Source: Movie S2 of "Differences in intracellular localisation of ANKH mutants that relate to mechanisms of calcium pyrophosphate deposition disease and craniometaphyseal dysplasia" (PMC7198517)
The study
ANKH exports pyrophosphate from cells, and mutations in it are linked to calcium pyrophosphate deposition disease and craniometaphyseal dysplasia. The authors put GFP-tagged normal or mutant ANKH into CH-8 articular chondrocytes and HEK293 cells, image where the protein is, and measure pyrophosphate, mineralization and related genes and enzyme activity.

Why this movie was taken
It is part of the check on imaging in CH-8 cells, with eGFP alone as the control and normal (wild-type) ANKH-eGFP as the test construct. The movie is a single panel showing the green (GFP) channel, from a Zeiss LSM 880 Airyscan confocal with temperature and CO2 control. The available text does not say whether the cells filmed carry eGFP alone, ANKH-eGFP or no plasmid. No frame interval or clock is given, and it is not stated whether the frames are successive times or focal planes. Scale bar 10 µm.

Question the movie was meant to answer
What does the green-channel signal look like in CH-8 cells, where in the cells is it, and does it change through the movie?

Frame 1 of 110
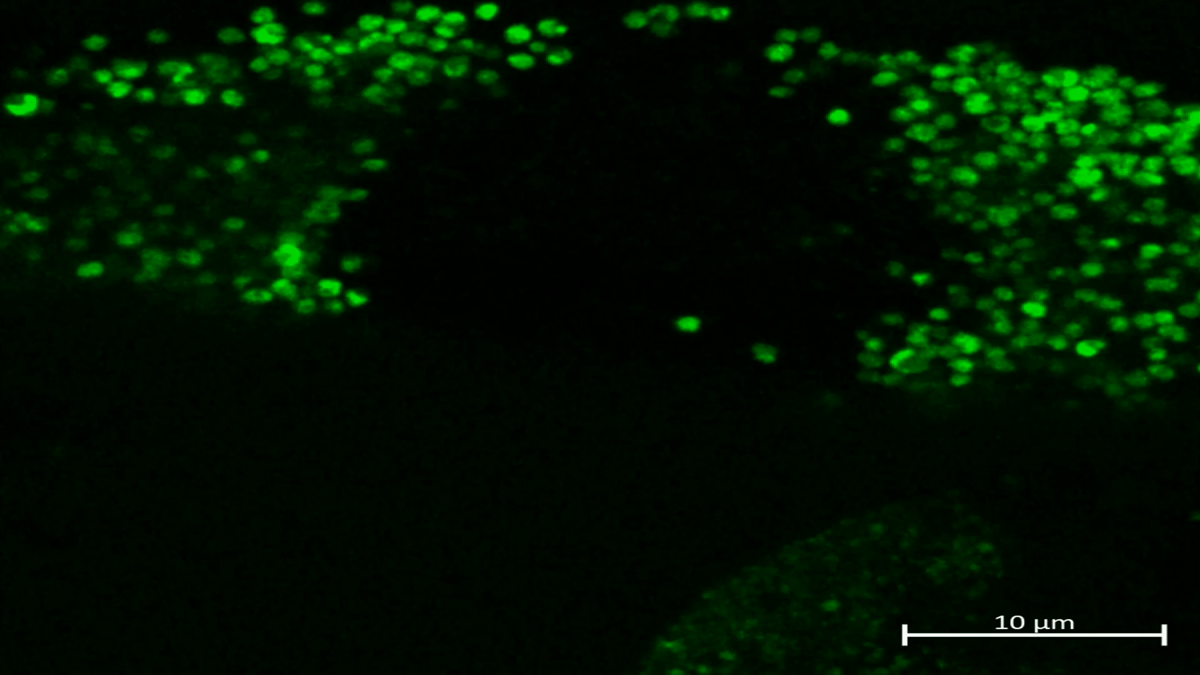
Chondrocytes keep extracellular pyrophosphate in balance: enough restrains hydroxyapatite formation, while too much favours calcium pyrophosphate crystals. ANKH, a multi-pass membrane protein, supports the export side of this balance, in HEK293 cells by releasing ATP that is then split to pyrophosphate [PMC7371198]. In osteoclasts, the normal mouse protein sits at the plasma membrane, ER, Golgi and lysosomes [PMC6200807]. Free eGFP, by contrast, usually spreads through both cytosol and nucleus. The movie tests which pattern these CH-8 cells show, and whether it changes.

At the start, one cell holds its signal in hundreds of separate, rounded bodies, roughly 1 µm across. They crowd the cytoplasm on either side of a dark zone about 20 µm long, probably the nucleus, with a thin row skirting its edge. Some bodies have brighter rims and paler centres, and a larger, dim one beside the nucleus carries a bright arc along one side, so its fluorescent material is uneven; many others look filled. No continuous plasma-membrane outline is visible. A neighbouring cell contains only faint, finer puncta, so the cells differ in fluorescent content, expression or focal depth.

This argues against a mainly soluble eGFP signal. The authors describe the large punctate structures in CH-8 cells as going with autofluorescence that masks both eGFP and ANKH-eGFP, so autofluorescent lysosomes or related storage organelles are the leading reading. ANKH-eGFP in endosomes or lysosomes, or aggregated eGFP, could still contribute, but the construct is unstated and no organelle marker is shown.

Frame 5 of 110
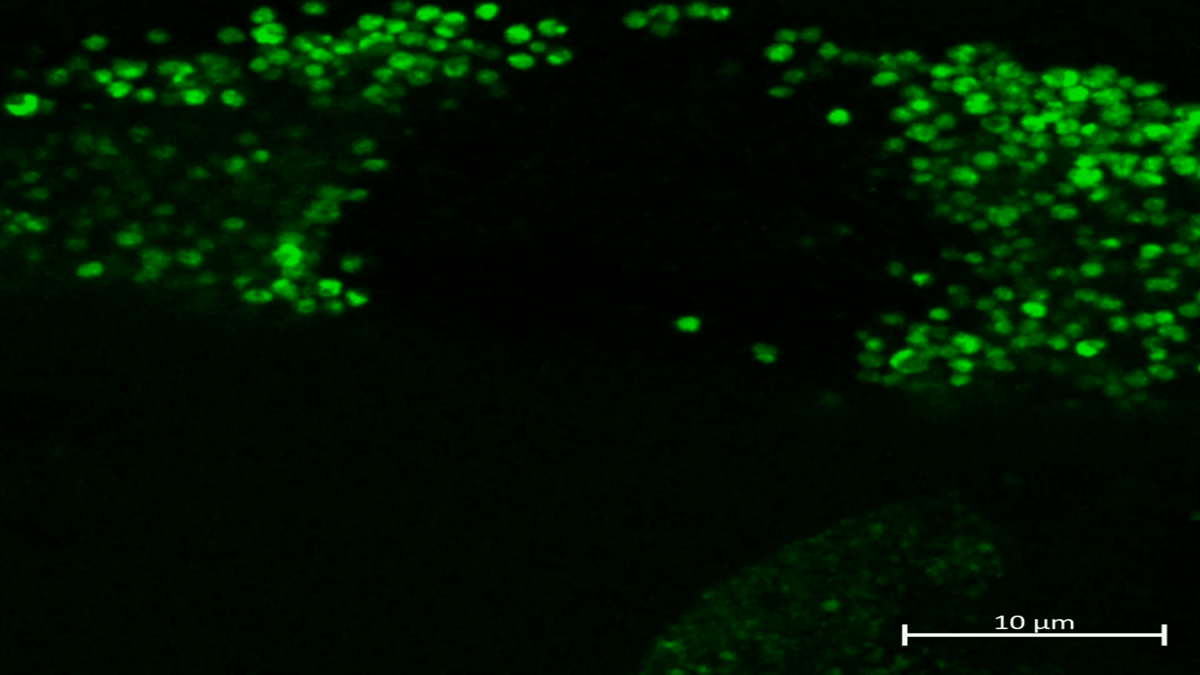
The fluorescent bodies did not visibly move, fuse, divide or change in brightness across these five frames: the isolated pair beside the probable nucleus, the larger body with its arc and the crowded cytoplasmic groups all keep their positions and shapes, and the neighbouring cell's fine puncta stay as faint as before.

In other living cells, endosomes and lysosomes jiggle and make occasional runs along microtubules at up to about a micrometre per second, so even a second or two of real time would usually shift some of them. Such complete stillness probably means that very little time has passed, or that one image is being held over several video frames, so it does not yet show that the organelles are immobile. It also gives no sign of a focal change, since bodies only about 1 µm across would change outline or drop out between clearly separated planes. The identity of the compartment and of the construct remains open.

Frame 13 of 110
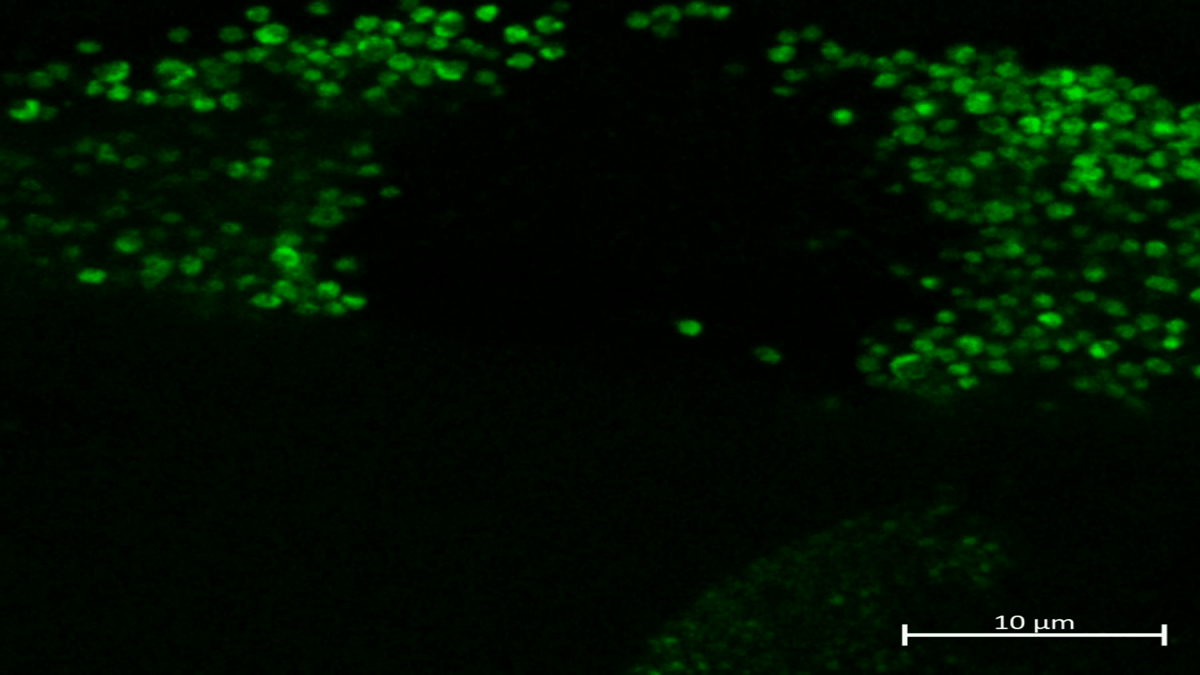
The fluorescent bodies are mobile after all, but most move only a little. They rearrange in two abrupt steps with complete stillness between, so the earlier stillness reflects one recorded image held over several video frames, as suspected.

In the crowded cytoplasm beside the probable nucleus, a typical body shifts by about 0.15 µm at each step, and some move a few tenths of a micrometre or more. Neighbours move by different amounts, while the larger body and the isolated pair shift only about 0.2 µm in total. This uneven jostling suggests separate organelles in a living, crowded cytoplasm rather than whole-cell drift or a rigid deposit. No long directed run or clear fusion can be followed.

Both cells lose about a quarter of their signal over the two steps, while the bodies stay equally sharp. That points to bleaching rather than a focal change, and does not tell GFP from autofluorescence, since both can bleach. Sideways displacement favours successive times over a focal series. The signal stays vesicular, with no shift to the nucleus or plasma membrane.

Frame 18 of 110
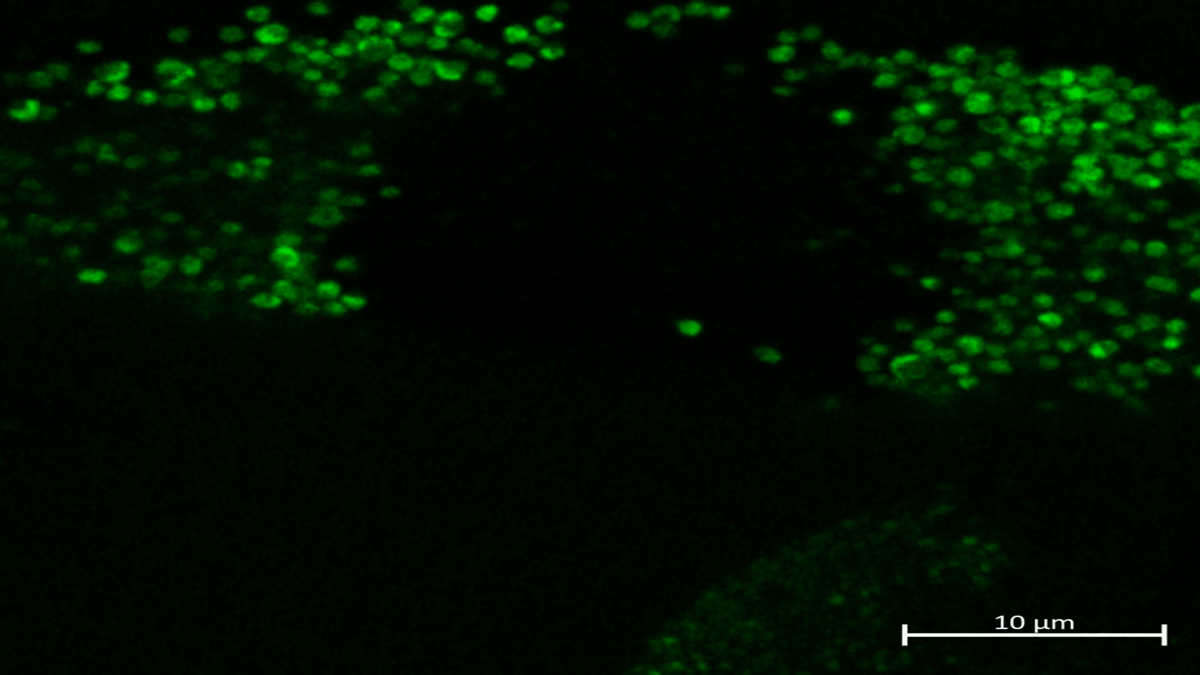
The fluorescent bodies show no visible change over this interval. The crowded bodies beside the probable nucleus, the larger one with its arc among them, the isolated pair and the neighbouring cell's faint puncta all keep their positions, outlines and brightness. This is probably another single recorded image held over several video frames, so it does not show that the organelles have stopped moving after the earlier jostling.

The dimming noted before does not continue here either. That is expected if no new image was recorded and the specimen was not scanned again. The signal remains in discrete cytoplasmic bodies, with the nuclear region dark and no continuous plasma-membrane outline. The next step between recorded images will be the useful test of whether the bodies keep shifting locally, travel further, or fade.

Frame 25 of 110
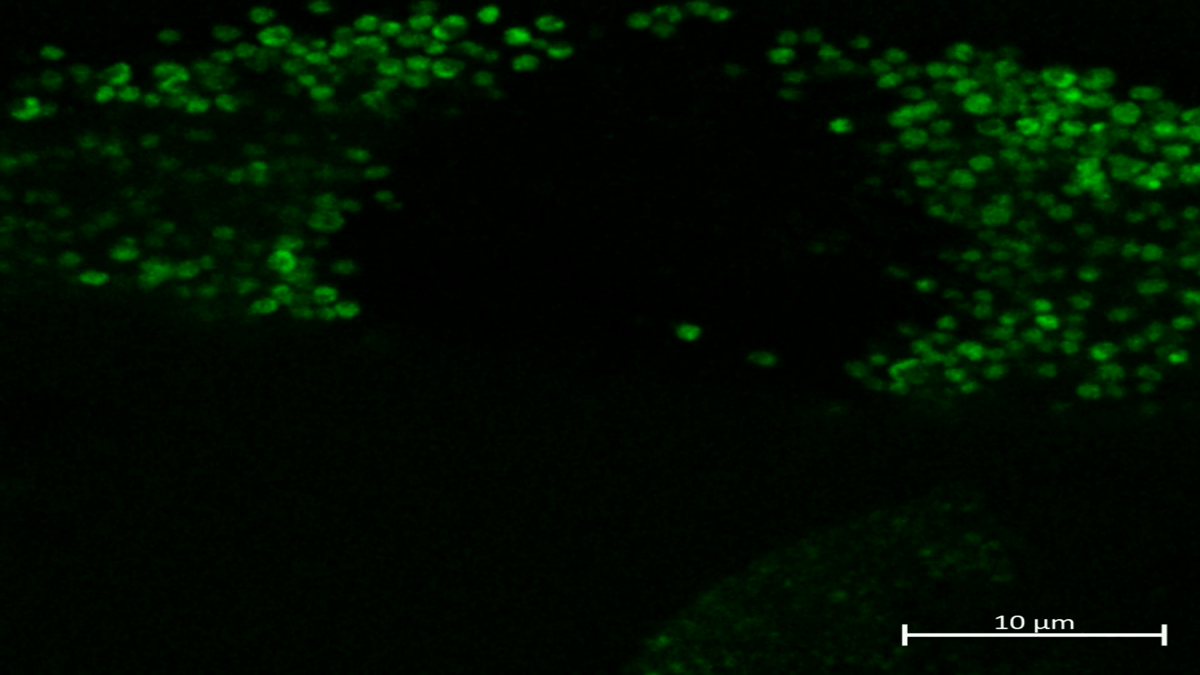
The fluorescent bodies keep jostling locally, again in two abrupt steps separated by held images. Most in the crowded cytoplasm move by a few tenths of a micrometre or less, neighbours by differing amounts, and a few near the cell's lower edge by about half a micrometre. The single body at the border of the probable nucleus makes one of the clearer moves, almost 0.5 µm in the first step and only about 0.15 µm in the next, while the isolated pair shifts about 0.1 µm at each. A small shared displacement may contribute, but it cannot explain the unequal movements. Such short excursions suggest vesicles confined by crowding or tethering; none makes a clear long-range run, although the unknown interval could hide brief ones.

The larger body keeps its one-sided bright arc, unchanged in size and in brightness relative to its neighbours, so its fluorescent material stays lopsided rather than spreading around it. Both cells dim by a further 10-15%, as bleaching predicts. The signal stays vesicular, with no visible transfer to the nucleus or plasma membrane.

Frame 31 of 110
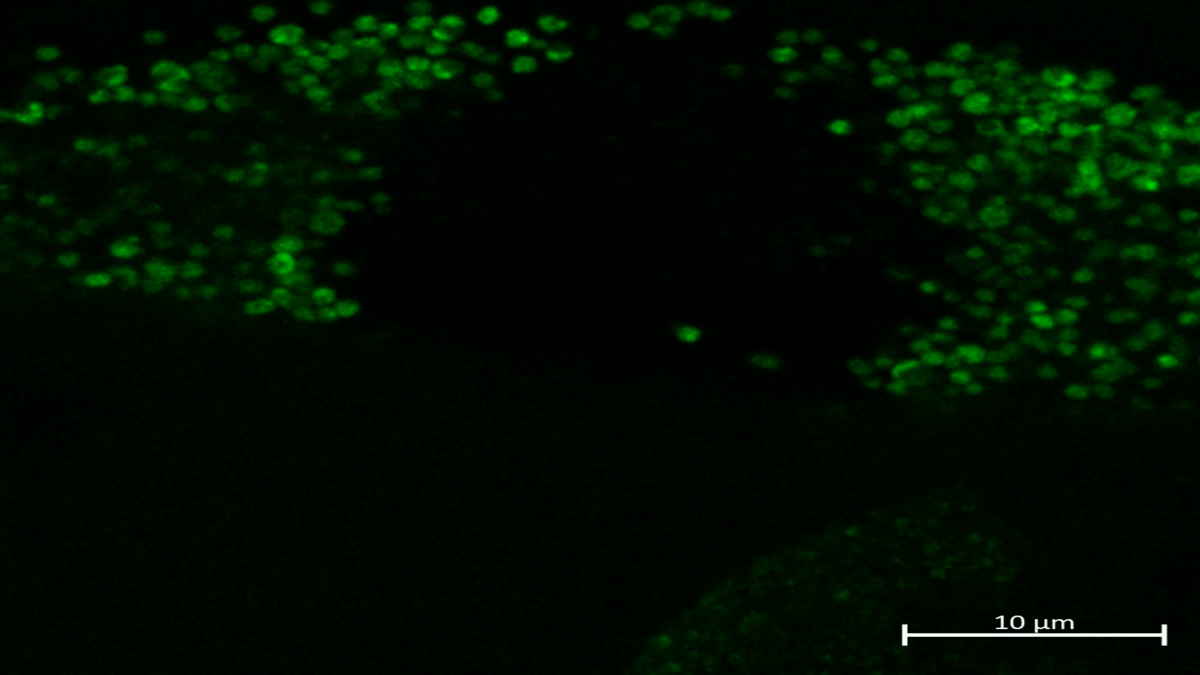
The fluorescent bodies take one more small, uneven step, after staying still until the last frame of this interval. In the crowded cytoplasm, several bodies near the cell's lower edge shift about 0.4 µm, and one in the cluster on the other side of the nucleus moves by about half a micrometre. The isolated pair and the single body at the nuclear border move only about 0.1 µm. Directions differ between neighbours, so drift explains only a small part. This again fits organelles nudged by their surroundings or pulled briefly by motors, then held back by crowding or tethers; the movie cannot separate these.

The larger body keeps its bright arc, as long and as bright relative to its neighbours as before, so nothing suggests rupture or turning. The bodies dim by a few per cent together, which fits bleaching. The signal remains vesicular, and nothing yet identifies the construct or compartment.

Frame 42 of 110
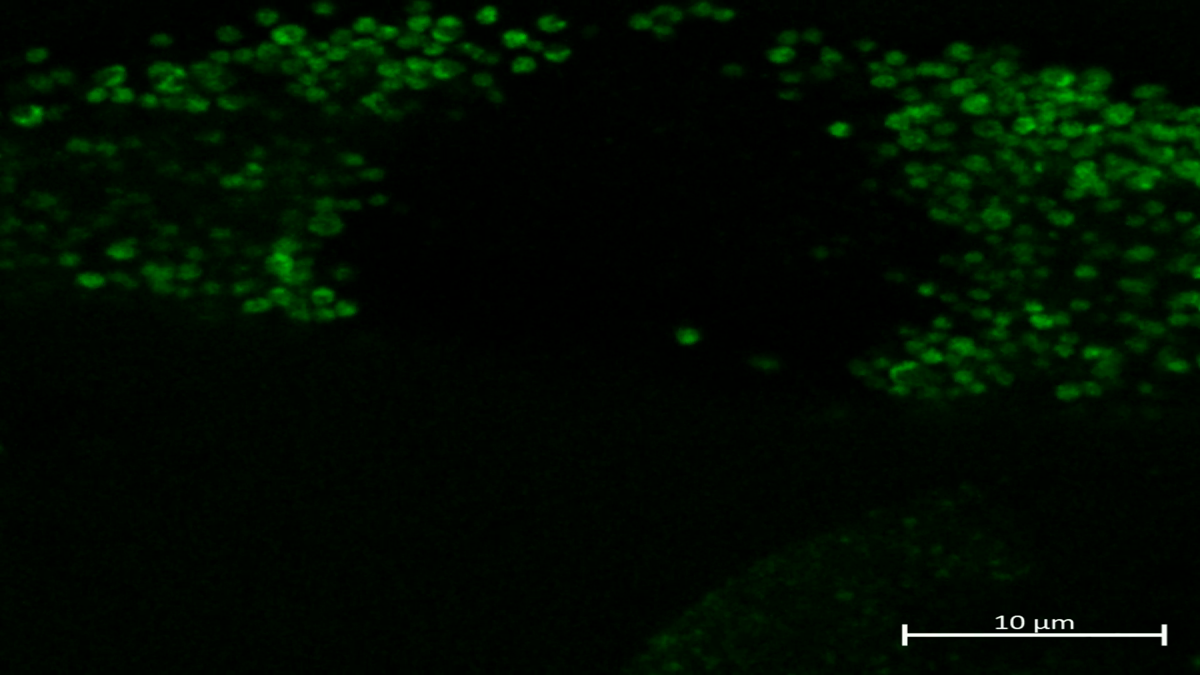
The fluorescent bodies make one more uneven local step about midway through this interval and then hold still, the same pattern of held images as before. Near the cell's lower edge, beside the larger body, some shift by about 0.3-0.5 µm in differing directions, and one at the far side of the other cytoplasmic group moves almost 0.5 µm. The isolated pair and the single body at the nuclear border share only about a 0.1 µm displacement, which is probably slight drift. The organelles therefore still seem confined, as crowding or tethering would produce, and none makes a clear long run.

Two faint bodies lying over the probable nucleus both remain, one of them dimmer, so they are probably vesicles just above or below it rather than signal inside. A body at the edge of the other group now shows a clearer rim and paler centre, so fluorescent material may line its membrane, though focus could contribute. The larger body keeps its bright arc. Both cells look slightly dimmer, as expected from bleaching.

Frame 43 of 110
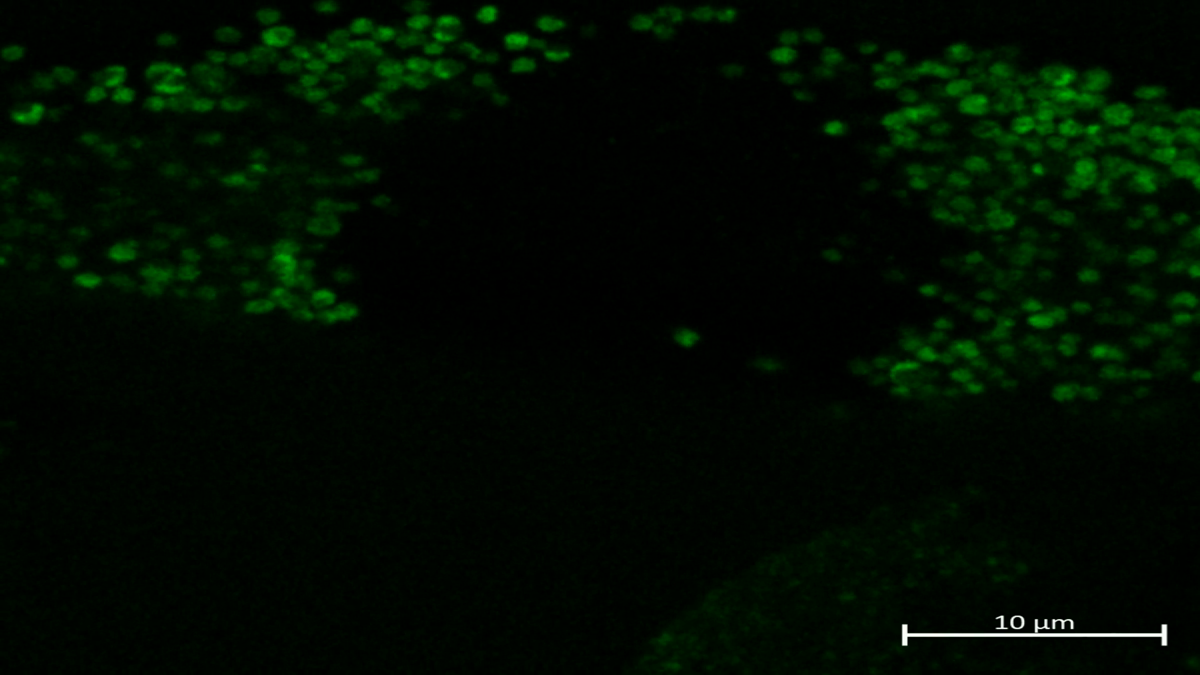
The fluorescent bodies rearrange again between these two frames, mostly over short distances. The single body at the nuclear border shifts about 0.2 µm and a faint one over the probable nucleus about 0.4 µm, while the isolated pair barely moves, so shared drift cannot account for the pattern. At the far edge of the other cytoplasmic group, a body may have moved nearly 1 µm. If it is the same body, that is the longest step so far and could be a brief motor-driven pull, but one step with an unknown interval cannot show this.

In the crowded cytoplasm, an irregular bright clump now resolves into closely apposed rounded bodies, and another near the lower edge looks looser. Neighbouring vesicles probably shifted apart or through focus; fission is not shown. The larger body keeps its bright arc. The signal stays vesicular, without moving to the nucleus or plasma membrane.

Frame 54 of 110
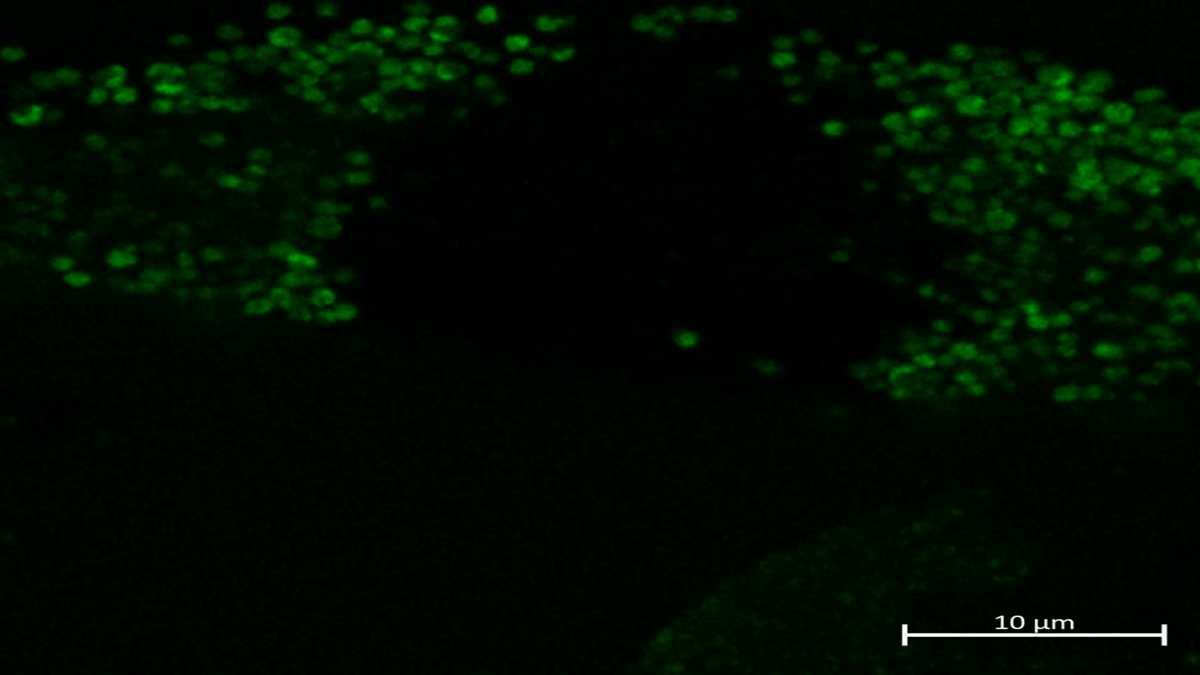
The fluorescent bodies make one more uneven step, around the middle of this interval, and otherwise hold still, so only one new arrangement was probably recorded. In the crowded cytoplasm, a bright rounded body becomes an irregular clump with its neighbours, and nearer the cell's lower edge a few bodies now sit in close contact. Across the nucleus, a bright upright cluster loosens and flattens, while bodies at the edges of that group shift about 0.3-0.4 µm. Contacts thus form in some places and loosen in others, as expected of vesicles repeatedly brought together and separated in a packed cytoplasm. Overlap in depth could look similar, and no two bodies clearly merge into one.

The isolated pair moves only about 0.1 µm, so shared drift remains minor. The larger body moves about 0.25 µm and keeps its arc, still as bright relative to its neighbours. The signal stays vesicular, leaving the nucleus dark and no plasma-membrane outline; construct and compartment remain unresolved.

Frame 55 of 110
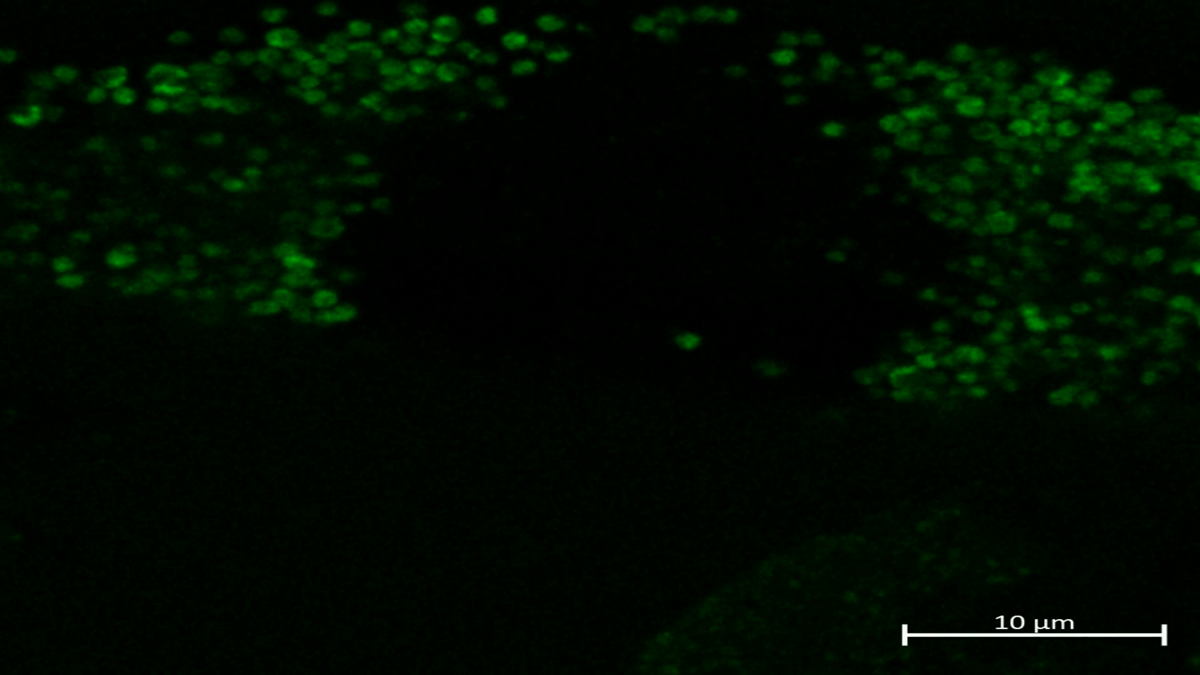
The fluorescent bodies take another small, uneven step between these two frames and remain confined to their neighbourhoods. At the outer edge of one cytoplasmic group, a body shifts about 0.35 µm, and a faint one over the probable nucleus moves about 0.2 µm, while the isolated pair moves only about 0.1 µm. In the crowded cytoplasm, most bodies keep the same neighbours, as expected if packing or tethers hold them back.

Near the cell's lower edge, a bright elongated body looks more compact and a faint one beneath it fades, probably through turning or a small change in depth rather than fusion. The larger body keeps its arc unchanged, so its fluorescent material stays concentrated on one side. A small body nearby now shows a rim and paler centre, as if its membrane or outer layer were the brighter part. The signal stays vesicular, with no spread to the nucleus or plasma membrane.

